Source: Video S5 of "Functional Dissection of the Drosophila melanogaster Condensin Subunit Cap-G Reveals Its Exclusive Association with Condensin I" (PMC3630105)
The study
Condensin complexes help shape and separate chromosomes in mitosis. The authors tag condensin subunits and fragments of Cap-G with fluorescent proteins, film them in living Drosophila embryos, and test which proteins they bind.

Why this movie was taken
It is part of a series mapping which regions of Cap-G control where it is in the cell. The fragment here, Cap-G[NM]-EGFP (amino acids 1–977 of 1351), keeps the predicted HEAT repeats but lacks the C-terminal third, where nuclear localisation signals are predicted. It is expressed with the GAL4/UAS system, and the embryo is filmed around epidermal mitosis 14. Left panel: EGFP alone, in grey. Right panel: merge of Cap-G[NM]-EGFP (green) and the histone His2Av-mRFP (red, marks chromatin). Single confocal sections; the printed clock is in min:sec and runs from 00:00 to 16:20, about 20 s per frame. No scale bar is shown.

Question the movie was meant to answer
Where is this Cap-G fragment relative to chromatin as cells go through the division cycle, and does that change?

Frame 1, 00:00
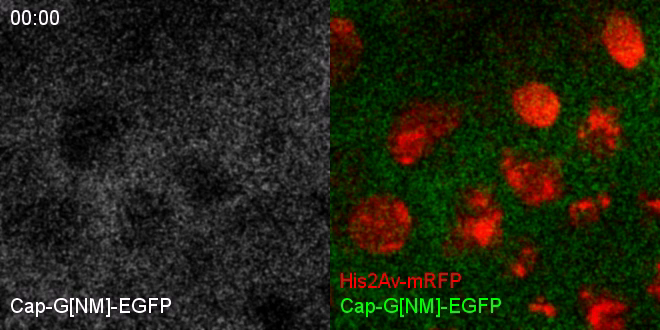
The cells are embryonic epidermal cells around mitosis 14, each dividing on its own schedule. In Drosophila, cells reach this division after a G2 pause that ends when Cdc25/String activates Cdk1. Condensin then helps compact chromosomes and lets sister chromatids separate cleanly. Its SMC2–SMC4 ATPase pair is closed by a kleisin, which carries HEAT-repeat subunits such as Cap-G. A subunit can reach DNA either by entering the intact nucleus or by waiting until the envelope becomes permeable in mitosis. Cap-G[NM] separates these steps: it keeps the HEAT repeats but lacks the predicted nuclear localisation signals, so mitosis tests whether the fragment can bind chromatin once the barrier is gone.

At present the fragment is mostly cytoplasmic. Cap-G[NM]-EGFP is diffuse between the nuclei and weaker where several large His2Av-labelled nuclei lie, which fits poor import or retention, although this faint, noisy signal cannot rule out a small nuclear pool.

Cell stages look mixed. Two smooth, round nuclei are the brightest in His2Av and hold as much fragment as the cytoplasm around them. Compact chromatin without exclusion is what nuclei rebuilt just after mitosis would show, so they may be sisters from a recent division. Other nuclei have clumped chromatin that may be condensing or may be heterochromatin; a single section cannot settle this. I see no clear metaphase plate or EGFP enrichment on chromatin yet.

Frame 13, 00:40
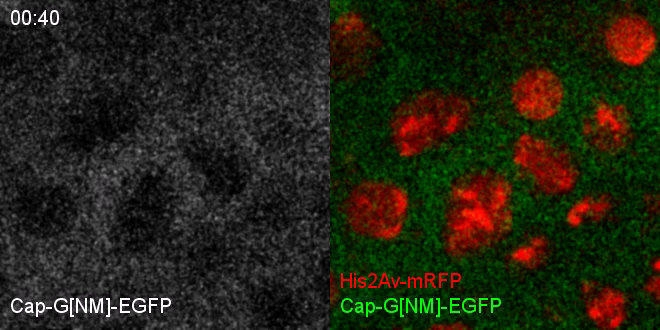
The larger nuclei are still keeping Cap-G[NM] out, so their envelopes are probably intact and these cells have not yet reached the permeable stage of mitosis. The EGFP-poor zone over the central clumped nucleus widens in step with its His2Av-mRFP outline. The fragment is low across the whole nuclear area, between the chromatin clumps as well as on them, which points to a barrier at the envelope rather than only a failure to bind DNA.

The central profile nearly doubles in area within 40 s while the other large nuclei stay within about 20% of their size, so the whole tissue has not simply shifted. This nucleus is probably moving into the section; in other pseudostratified epithelia nuclei migrate apically before dividing (PMC7342018). Early swelling may add to it. Its bright chromatin masses could be early prophase condensation or clustered heterochromatin.

The two smooth nuclei have begun to change too. Their EGFP falls to about 80% of the cytoplasmic level and their His2Av dims, as expected if young nuclei are decondensing and starting to exclude the fragment. No cell has visibly formed a metaphase plate.

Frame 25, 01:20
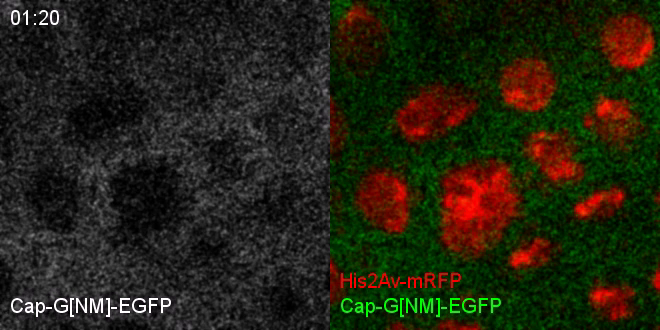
The central nucleus is still keeping Cap-G[NM] out, and this is now the clearest exclusion in the field: its EGFP-poor area has become broader and darker, matching the full His2Av outline. Its envelope is therefore probably still a barrier. Its profile is now about 2.7 times its starting area, too fast for swelling alone to be a likely cause, so much of the change is probably the nucleus moving into the section. Inside, chromatin has gathered into a bright mass with thick branches, which fits prophase condensation better than before, although a deeper cut through clustered heterochromatin could look similar. If it is prophase, the chromatin is compacting with little of this fragment present, presumably using endogenous condensin and other factors.

The two smooth nuclei continue the opposite course: they enlarge, their His2Av dims by about a quarter to a third from the start, and their EGFP falls to about two-thirds of the cytoplasmic level. They are probably newly rebuilt nuclei that are regaining exclusion. The elongated neighbour keeps a steady gap. The small bar of chromatin nearby resembles an edge-on plate, but it carries no EGFP enrichment and may be only a grazing cut. Nothing yet shows chromatin binding by the fragment.

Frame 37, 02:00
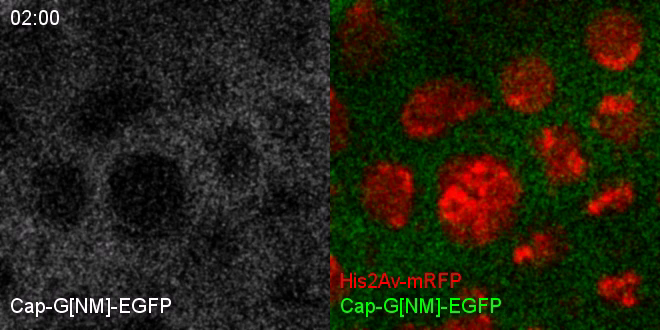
The central cell is probably in prophase, compacting its chromosomes inside an envelope that still keeps Cap-G[NM] out. Its single thick His2Av mass has resolved into several bright clumps and short strands with darker gaps between them, as expected if chromosomes are condensing separately, although a shift in optical plane could contribute. The nucleus has a rounder profile and the EGFP-poor area now matches it with a sharp edge. No fragment gathers on the bright chromatin, so it still has little access to these chromosomes.

A smaller neighbour with bright chromatin at both ends also keeps a clear EGFP gap, so exclusion is not limited to large nuclei. The two smooth nuclei go on losing EGFP, to a little over half the cytoplasmic level, and have drawn about 10% closer together, which fits sisters settling after division. Next to the central cell, another small nucleus has one compact bright spot beside dim chromatin, more like an interphase nucleus with clustered heterochromatin than a condensing one. The bar-shaped chromatin keeps its form without EGFP enrichment; dim chromatin alongside it makes a metaphase plate less likely.

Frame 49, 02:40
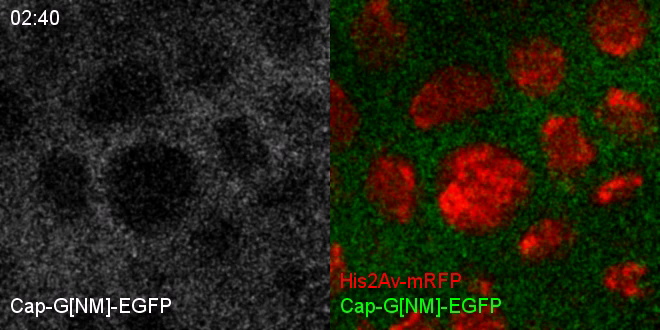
The central cell is still holding its envelope closed to Cap-G[NM]. Its His2Av profile has stopped widening, while the EGFP inside falls further, to about a quarter of the surrounding cytoplasm, and no fragment collects on the chromatin. The section now probably passes through the middle of the nucleus, so less signal leaks in from above and below. Bright, mottled chromatin fills most of this nucleus, with the densest mass against one edge. That still fits prophase, when chromosomes condense throughout the nucleus and some stay near the envelope. However, the separate clumps I described at 02:00 have not become more distinct, so some of that apparent separation came from the optical plane.

The elongated neighbour keeps the same clear gap beneath smooth, dim chromatin. The small nucleus with one bright spot has gained a wider His2Av profile and a deeper EGFP gap, so it too excludes the fragment when cut more fully. The two smooth nuclei now hold only about 40% of the cytoplasmic level, approaching the elongated nucleus. Exclusion therefore seems common to interphase-like nuclei and the probable prophase nucleus, and is rebuilt over minutes in young ones. None shows envelope breakdown or a clear metaphase plate.

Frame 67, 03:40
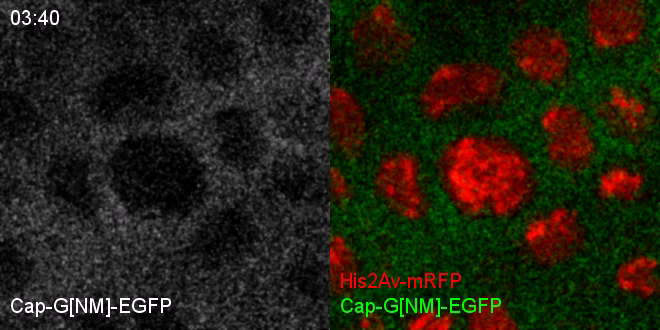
The central cell is advancing through prophase, with its envelope still a working barrier to Cap-G[NM]. Its chromatin has coarsened into thick, bright, interwoven strands with darker spaces between them. This texture holds over the last two time points even as individual strands change in section, so it is better evidence for condensation than the clumps at 02:00. The strands now lie slightly inside a dim His2Av rim, and the EGFP-poor area reaches out to that rim. Exclusion therefore follows the nuclear boundary rather than the chromatin, as expected if the envelope, not crowding by chromosomes, keeps the fragment out. The fragment has still not had a real chance to bind.

The two smooth nuclei now exclude the fragment about as well as the older elongated nucleus. They have also lost nearly half their starting His2Av intensity and moved about a quarter closer together, so they are very probably sisters that left mitosis shortly before the movie began and took about three to four minutes to restore exclusion. The bar-shaped chromatin has become an irregular clump with an EGFP-poor surround, making a metaphase plate still less likely; it is probably a nucleus cut through its heterochromatin.

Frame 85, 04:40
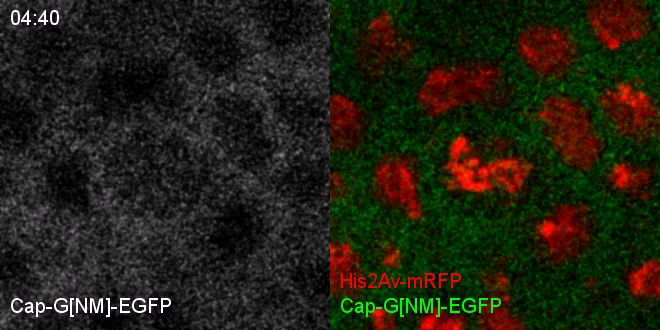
The central cell has entered prometaphase: its nuclear envelope has become permeable and Cap-G[NM] has flowed in. Exclusion was still sharp at 04:00, the nuclear area was partly filled at 04:20, and by 04:40 its EGFP has risen to about 70% of the cytoplasmic level. Neighbours still exclude the fragment, so a focus shift is unlikely. The dim His2Av rim has also largely gone, probably as unbound histone escaped. In Drosophila, mitotic kinases including Cdk1 dismantle nuclear pores while much of the membrane can persist, so permeability need not mean the whole envelope has gone.

The chromosomes have meanwhile drawn into a compact, irregular clump with a projecting arm, consistent with spindle microtubules capturing and moving them, although no spindle is labelled. This is the first real binding test. EGFP now overlaps the chromatin, but it is no higher on chromatin than in the nuclear space beside it. So far the fragment has gained access without detectable enrichment; weak or slow binding remains possible in this noisy signal, and mixing with the cytoplasm is not yet complete.

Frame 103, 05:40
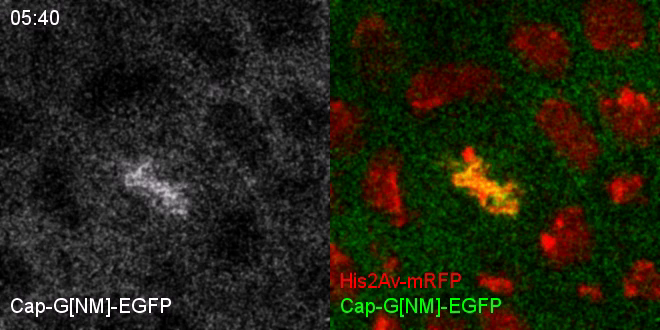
Cap-G[NM] is now loading onto the mitotic chromosomes, so the lack of enrichment at 04:40 was an early stage of access rather than a failure to bind. At 05:00 the nuclear space has filled to the cytoplasmic level and EGFP on chromatin already stands about 40% above it. The excess grows to nearly twofold at 05:20 and almost threefold by 05:40, in a shape matching His2Av. A rise above the cytoplasm needs retention on chromosomes, so the C-terminal third is dispensable for chromatin association. Binding probably occurs through incorporation into condensin complexes, though direct DNA contact is possible. Enrichment follows the first visible entry at 04:20 by no more than about 40 s, so access, rather than a long preparatory step, may set much of the delay. The slower climb afterwards could reflect binding kinetics, complex assembly or mitotic phosphorylation. In human cells, too, condensin I is cytoplasmic in prophase and loads once the envelope breaks down (PMC6028534).

Meanwhile the chromosomes have drawn from a loose cluster into a narrower, ragged bar, as expected during congression towards a metaphase plate. One protruding chromatin knob carries much less EGFP, perhaps heterochromatin that loads less or later. Interphase-like neighbours still exclude the fragment, so loading is specific to the dividing cell.

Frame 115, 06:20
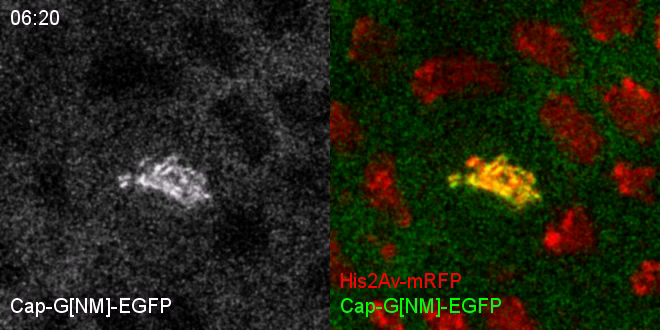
The dividing cell is still in prometaphase and is loading more Cap-G[NM] onto its chromosomes. By 06:20 the fragment stands out further above the cytoplasm and forms fine, curved threads with dark gaps between them, so it is following individual chromosomes or arms rather than filling a diffuse zone. Condensin is known to concentrate along chromatid axes, and these threads may be such axes, though this section cannot separate axis from whole chromatid.

The chromosome mass broadened by 06:00 and stayed open, so the narrow bar at 05:40 was not a settled plate; the figure has probably turned or been cut differently while chromosomes keep moving. A small piece beside the main mass carries strong EGFP but little His2Av, perhaps an uncongressed chromosome or an arm end. The His2Av-rich knob, by contrast, remains EGFP-poor, though slightly less so, which favours a lasting local difference such as heterochromatin over a simple delay. Neighbouring nuclei still exclude the fragment.

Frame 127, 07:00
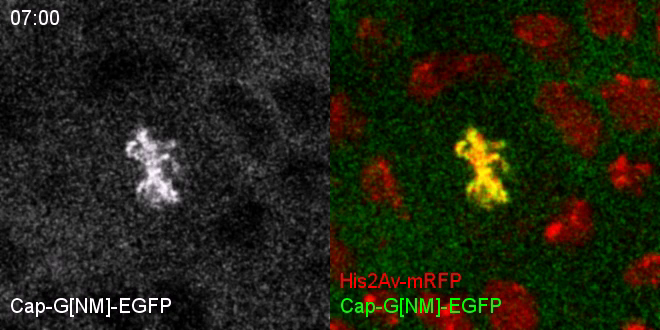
The dividing cell is drawing its chromosomes toward a metaphase plate while Cap-G[NM] stays bound to them. The open chromosome mass becomes a branched wedge at 06:40, then by 07:00 a narrower bar with a dense waist, lying steeply across its earlier long axis. Because the figure changes shape as it reorients, this is not simple rigid rotation. Microtubules are probably pulling chromosomes into line while the unlabelled spindle turns or tilts through the section. Arms and a small loop still project from the bar, so I would call this late prometaphase rather than a settled metaphase.

Cap-G[NM] follows these arms as well as the core, and its signal is brightest where chromosomes crowd together, so part of the increase may be packing rather than new loading. The distinct EGFP-poor knob is no longer evident, which weakens my case at 06:20 for a lasting heterochromatin difference, although it could have left the section. Interphase-like neighbours still exclude the fragment.

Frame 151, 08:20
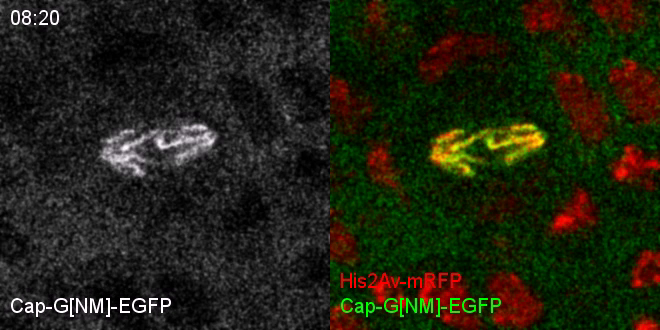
The dividing cell has passed from metaphase into anaphase, and Cap-G[NM] stays on the chromosomes as they separate. They hold a narrow plate at 07:20 and 07:40, open into a rounded mass with a dark centre by 08:00, and form two sets pulling apart across the former plate by 08:20. The 08:00 shape could be the first separation, a tilted plate, or both. Anaphase follows when APC/C triggers securin destruction, freeing separase to cut cohesin; that is known from other work.

Each set bends into a pole-facing apex with arms trailing toward the other, as expected if kinetochore microtubules lead at the centromeres. The fragment lines these arms as thin threads, so its binding survives sister separation, when condensin helps to resolve and recoil arms. One long strand nearly spans the gap; it may be a trailing arm, and I cannot call it a bridge. The pole-facing apices look relatively richer in His2Av, perhaps from pericentric heterochromatin. Neighbouring nuclei still exclude the fragment.

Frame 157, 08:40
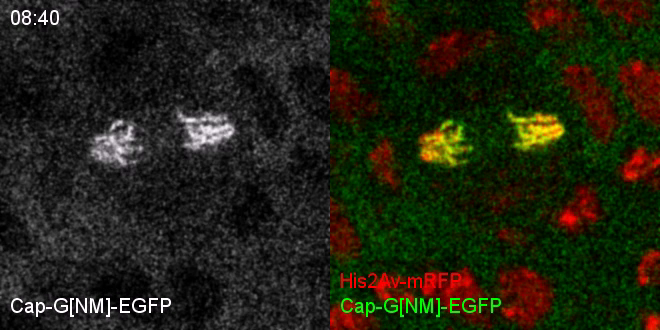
The dividing cell has moved further into anaphase and separated its sister chromosome sets, with Cap-G[NM] still bound to both. In 20 s their centres move roughly 40% farther apart and an open gap forms between them. Spindle forces are probably pulling kinetochores poleward, elongating the spindle, or both; without labelled poles I cannot separate these contributions.

The strand that nearly spanned the gap at 08:20 is gone from this section, which favours a trailing arm that has since withdrawn over a persistent bridge. Arms still trail inward, one curling into a loop, and each set remains about as long as before, so the gap opens mainly by moving whole sets rather than by shortening arms.

The fragment follows these arms closely but shows no enrichment in the gap, so it travels with chromatin rather than staying at the midzone. The pole-facing side remains relatively His2Av-rich, most clearly in one set, consistent with pericentric heterochromatin carrying less fragment. Neither set shows release or re-exclusion yet.

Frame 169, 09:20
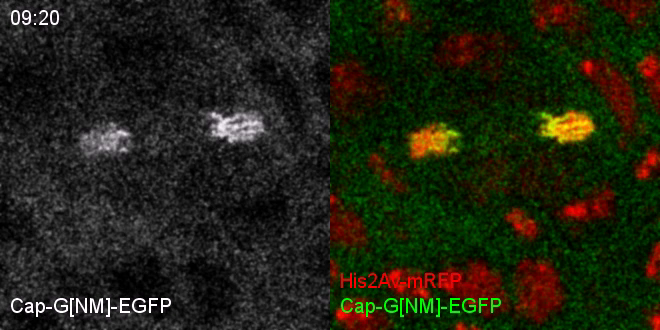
The dividing cell is in late anaphase, and Cap-G[NM] is probably starting to come off its chromosomes. EGFP weakens on both sister sets by 09:20, most clearly in the set that already had the His2Av-richer pole side. His2Av stays bright there, so a simple loss of focus is unlikely, although tighter chromatin packing could also raise His2Av relative to EGFP. The pole-facing chromatin is now the most depleted, while trailing arm tips keep relatively more fragment. Release may therefore begin near the poles, or simply show first where loading was lower. Condensin I is known to leave chromatin late in mitosis as Cdk1 activity falls.

The sets keep separating at a fairly steady rate, with their centres about 40% farther apart after 40 s. That is slower than the initial burst. The loop and spread arms have drawn into more compact masses, consistent with arm recoil catching up with the leading centromeres. No strand spans the gap, and neither set yet excludes the fragment.

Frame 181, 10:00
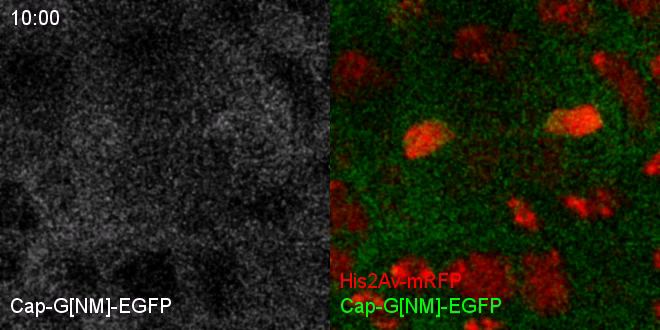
The dividing cell is entering telophase, and both daughter chromosome sets have now released nearly all their Cap-G[NM]. This confirms the unloading suspected at 09:20. EGFP on both sets falls sharply by 09:40, and by 10:00 it is close to the cytoplasmic level, while His2Av stays bright. That argues against focus loss, and bleaching should not strip chromatin alone. Release takes well under a minute, faster than loading did, so it looks like an active switch, probably falling Cdk1 activity with phosphatases reversing mitotic phosphorylation.

The last fragment remains on the inward-facing arm ends, most clearly in one set, so unloading does appear to run from the pole side inward, although initial loading differences may contribute. Neither set shows an EGFP-poor hole like the neighbouring nuclei, so release seems to precede any visible re-exclusion by a rebuilt envelope.

The sets move only about 10–15% farther apart, so separation is slowing. Their trailing arms have merged into smooth, compact masses even as the fragment leaves.

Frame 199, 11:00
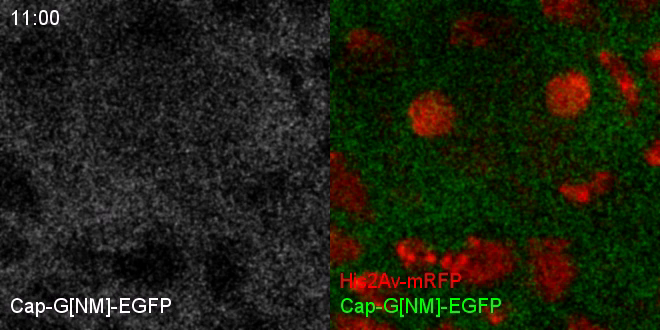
The dividing cell is in telophase, rebuilding two daughter nuclei from chromosomes that have now lost their Cap-G[NM] enrichment. The wedge-shaped sets shorten and smooth by 10:20, become round by 10:40, and are slightly larger discs by 11:00, with His2Av more even and about a fifth dimmer in both. That fits chromatin starting to decondense inside re-forming envelopes, probably helped by nuclear import, although neither envelope nor import is labelled.

The last fragment on the inward-facing arm ends fades by 10:20, completing the release. Yet neither daughter shows the EGFP-poor hole still clear in interphase-like neighbours: EGFP inside stays close to the cytoplasmic level. These smooth, bright, non-excluding discs look just like the pair at 00:00, which supports reading that pair as newly formed sisters. The new envelopes may still leak, or may have enclosed some fragment that has not been diluted or removed; this noisy signal cannot distinguish these. Rounding therefore precedes visible re-exclusion.

The daughters' centres no longer separate and end slightly closer, so anaphase movement has probably finished, though cell movement or tilt could explain the small approach.

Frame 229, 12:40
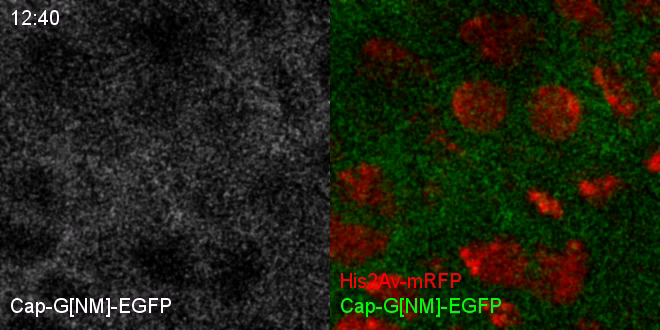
The dividing cell has moved from late telophase into early interphase, and its two daughter nuclei are expanding, moving back toward each other and beginning to exclude Cap-G[NM]. Their diameters grow by 20–25%, while His2Av becomes more than a third dimmer and more even, as expected from decondensing chromatin and nuclear import. Their separation falls by nearly half, steadily until it slows at the end, so the small approach at 11:00 was the start of real movement. Spindle disassembly and recentring of nuclei as daughters respread probably drive it, though tilt may contribute and neither spindle nor cell boundary is labelled.

Each daughter keeps its brightest His2Av on the side away from its sister, consistent with pericentric heterochromatin clustered at the old pole (Rabl arrangement).

EGFP inside both daughters falls from near the cytoplasmic level at 11:20 to about 70% of it by 12:40, although the gap is too shallow to stand out in any one noisy frame. The envelopes are therefore probably becoming selective within about two minutes of the last fragment leaving the chromatin. The pair seen at 00:00 lost EGFP at a similar rate. A compact chromatin bar in the section nearby carries no fragment, arguing against a metaphase plate.

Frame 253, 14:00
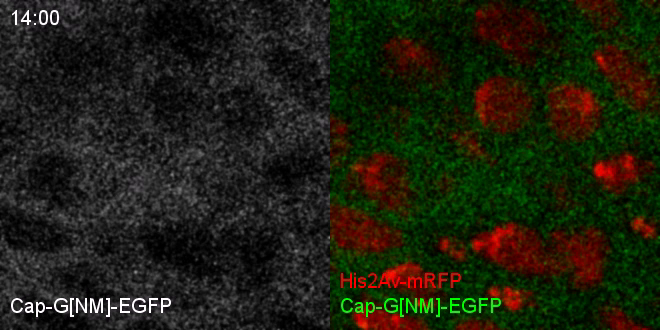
The daughter nuclei are strengthening their exclusion of Cap-G[NM]. EGFP inside them falls from about 70% of the cytoplasmic level to about half, and EGFP-poor areas matching their His2Av outlines can now be seen by eye, although most older nuclei still have somewhat deeper holes. This fits rebuilt envelopes that are selective. Fragment trapped during envelope closure may simply be diluted as nuclei swell with imported protein: since 11:00 the nuclear profiles have grown enough for the volume of a roughly spherical nucleus to about double, which could by itself halve the concentration. Export or degradation may add to this. Without its predicted localisation signals, the fragment probably cannot be re-imported efficiently.

The nuclei enlarge only slightly now and their approach has nearly stopped, so the fast post-mitotic rearrangement is ending. His2Av stays dim inside and brightest on the sides facing away from the sister, so the Rabl-like polarity persists.

The nearby chromatin bar changes shape and then leaves the section without gaining fragment or separating, supporting a grazed interphase nucleus.

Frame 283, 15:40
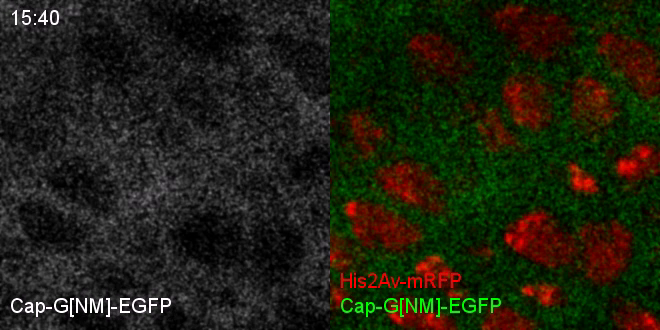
The daughter cells are settling into early interphase, and their exclusion of Cap-G[NM] persists without clearly deepening. EGFP over both daughter nuclei stays near half the cytoplasmic level through 15:20, varying from frame to frame, while older nuclei mostly hold about 35–45%. The deepening therefore stops at about the time the nuclei stop swelling, as expected if dilution removed much of the trapped fragment. By 15:40 the gap looks shallower, most in one daughter, but the daughters' His2Av profiles also narrow toward ovals, so reshaping or a shallower cut, with more cytoplasm sampled, could hide further clearance.

The two nuclei mostly drift along with their neighbours, so their post-mitotic approach has essentially ended. One daughter keeps its bright chromatin facing away from its sister; in the other this polarity is now less distinct, so the Rabl-like pattern is less certain there.

A compact chromatin piece brightens between the neighbours by 15:40 without gaining fragment. Having flickered in faintly earlier, it is probably heterochromatin of a grazed nucleus, not mitotic chromosomes.

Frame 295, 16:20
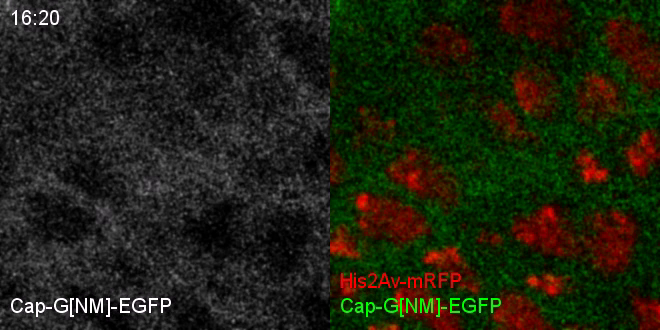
The daughter cells remain in early interphase, with no detectable return of Cap-G[NM] to their chromatin and still only weak exclusion from their nuclei. Their His2Av profiles shrink by about a quarter to a third in one or both over these 40 s while older nuclei keep EGFP gaps of about the same depth, so the section is probably leaving the daughters and their shallow gap no longer reports how far recovery has gone. The compact chromatin between the neighbours becomes lobed without gaining fragment or forming a plate, still fitting clustered heterochromatin in a grazed nucleus.

Across the one division followed here, the fragment stays outside the prophase nucleus, enters in prometaphase, enriches on chromosomes within about 40 s of first entry, and leaves between late anaphase and early telophase. Exclusion then returns over the next few minutes, as it also did in the young sister pair present at the start. The N-terminal two-thirds of Cap-G therefore supports mitotic chromatin association without the C-terminal third. Whether it does so within a functional condensin complex needs the binding experiments.

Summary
Cap-G[NM] behaves as a mitotic chromosome-binding protein whose access is probably gated by the nuclear envelope and whose binding follows mitotic state. Until 04:00 the central nucleus excludes it while chromatin coarsens in prophase (clear at 03:40). At 04:20–04:40 the envelope becomes permeable and the fragment enters, reaching about 70% of the cytoplasmic level with no preference for chromatin. By 05:00 it is about 40% above the cytoplasm on the prometaphase chromosomes, by 05:40 almost threefold, and it traces individual arms by 06:20. Binding continues while chromosomes align (07:00), form a plate (07:20–07:40) and separate in anaphase (by 08:20). EGFP weakens by 09:20 and is near the cytoplasmic level by 10:00, while His2Av stays bright. This probably reflects reversal of mitotic phosphorylation as Cdk1 activity falls. The daughters round up by 11:00, then expand and approach each other. EGFP inside them falls from the cytoplasmic level at 11:20 to about 70% by 12:40 and about half by 14:00. Two bright, smooth nuclei at 00:00 follow the same course, from no exclusion to that of an older nucleus by about 03:40, so they are very probably sisters from an earlier division.

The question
Yes, its location changes: Cap-G[NM] is mainly cytoplasmic in established interphase and prophase (00:00–04:00), enters the nuclear area at 04:20–04:40, coats chromosomes from prometaphase through anaphase (05:00–09:20), and leaves by 10:00. Newly formed nuclei start with fragment inside and lower it over about three to four minutes. Neighbouring nuclei keep excluding it while the dividing cell loads it, so the change is cell-cycle specific. The movie answers this clearly for the one complete division followed.

The companion movies sharpen the reading. Full-length Cap-G-EGFP is nuclear in interphase of cycle 12 and already marks condensing chromosomes in round prophase nuclei. Cap-G[C]-EGFP is nuclear in interphase, disperses through the dividing cell and gathers again on the separating sets. The C-terminal third is therefore dispensable for mitotic chromatin association but probably supplies nuclear import or retention. The movie only partly explains mechanism: it lacks an envelope marker and a test of condensin incorporation, and noise could hide a small nuclear pool.

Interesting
1. Enrichment is visible within about 40 s of first entry, before or as the nuclear space finishes filling, and then climbs for about two minutes. Access may set the start, and complex assembly or mitotic phosphorylation the slower climb; phosphorylation of the kleisin N-terminal tail accelerates condensin I loading in frog egg extract (PMC9797191). Timing is fairly secure at 20 s resolution, cause is not. Test: co-image another condensin subunit and an envelope marker, then alter phosphorylation sites or binding regions.

2. Release appears to start at the pole-facing chromatin and end on trailing arm tips (09:20–10:20). EGFP relative to His2Av was already lower at the poles at 08:40, so unequal loading contributes, but the tips also lose proportionally less at first. Full-length Cap-G and Cap-D2 also linger on trailing arm tips in many cycle-12 divisions, so the pattern is not caused by the truncation. It could reflect local phosphatase or kinase activity. Confidence is moderate for the order, low for the cause. Test: three-dimensional imaging with centromere and heterochromatin markers, comparing loss rates after normalising initial signal.

3. Young nuclei re-exclude the fragment over minutes in two sister pairs. The daughters' growth could roughly double nuclear volume by 14:00, enough to halve trapped fragment by dilution alone; the earlier pair falls to about 36% of the cytoplasmic level, which may also need export or degradation. Confidence is moderate to high for the delay and the earlier pair's identity, low for mechanism. Test: track lineages with an import reporter, photoconvert the trapped fragment and inhibit export.

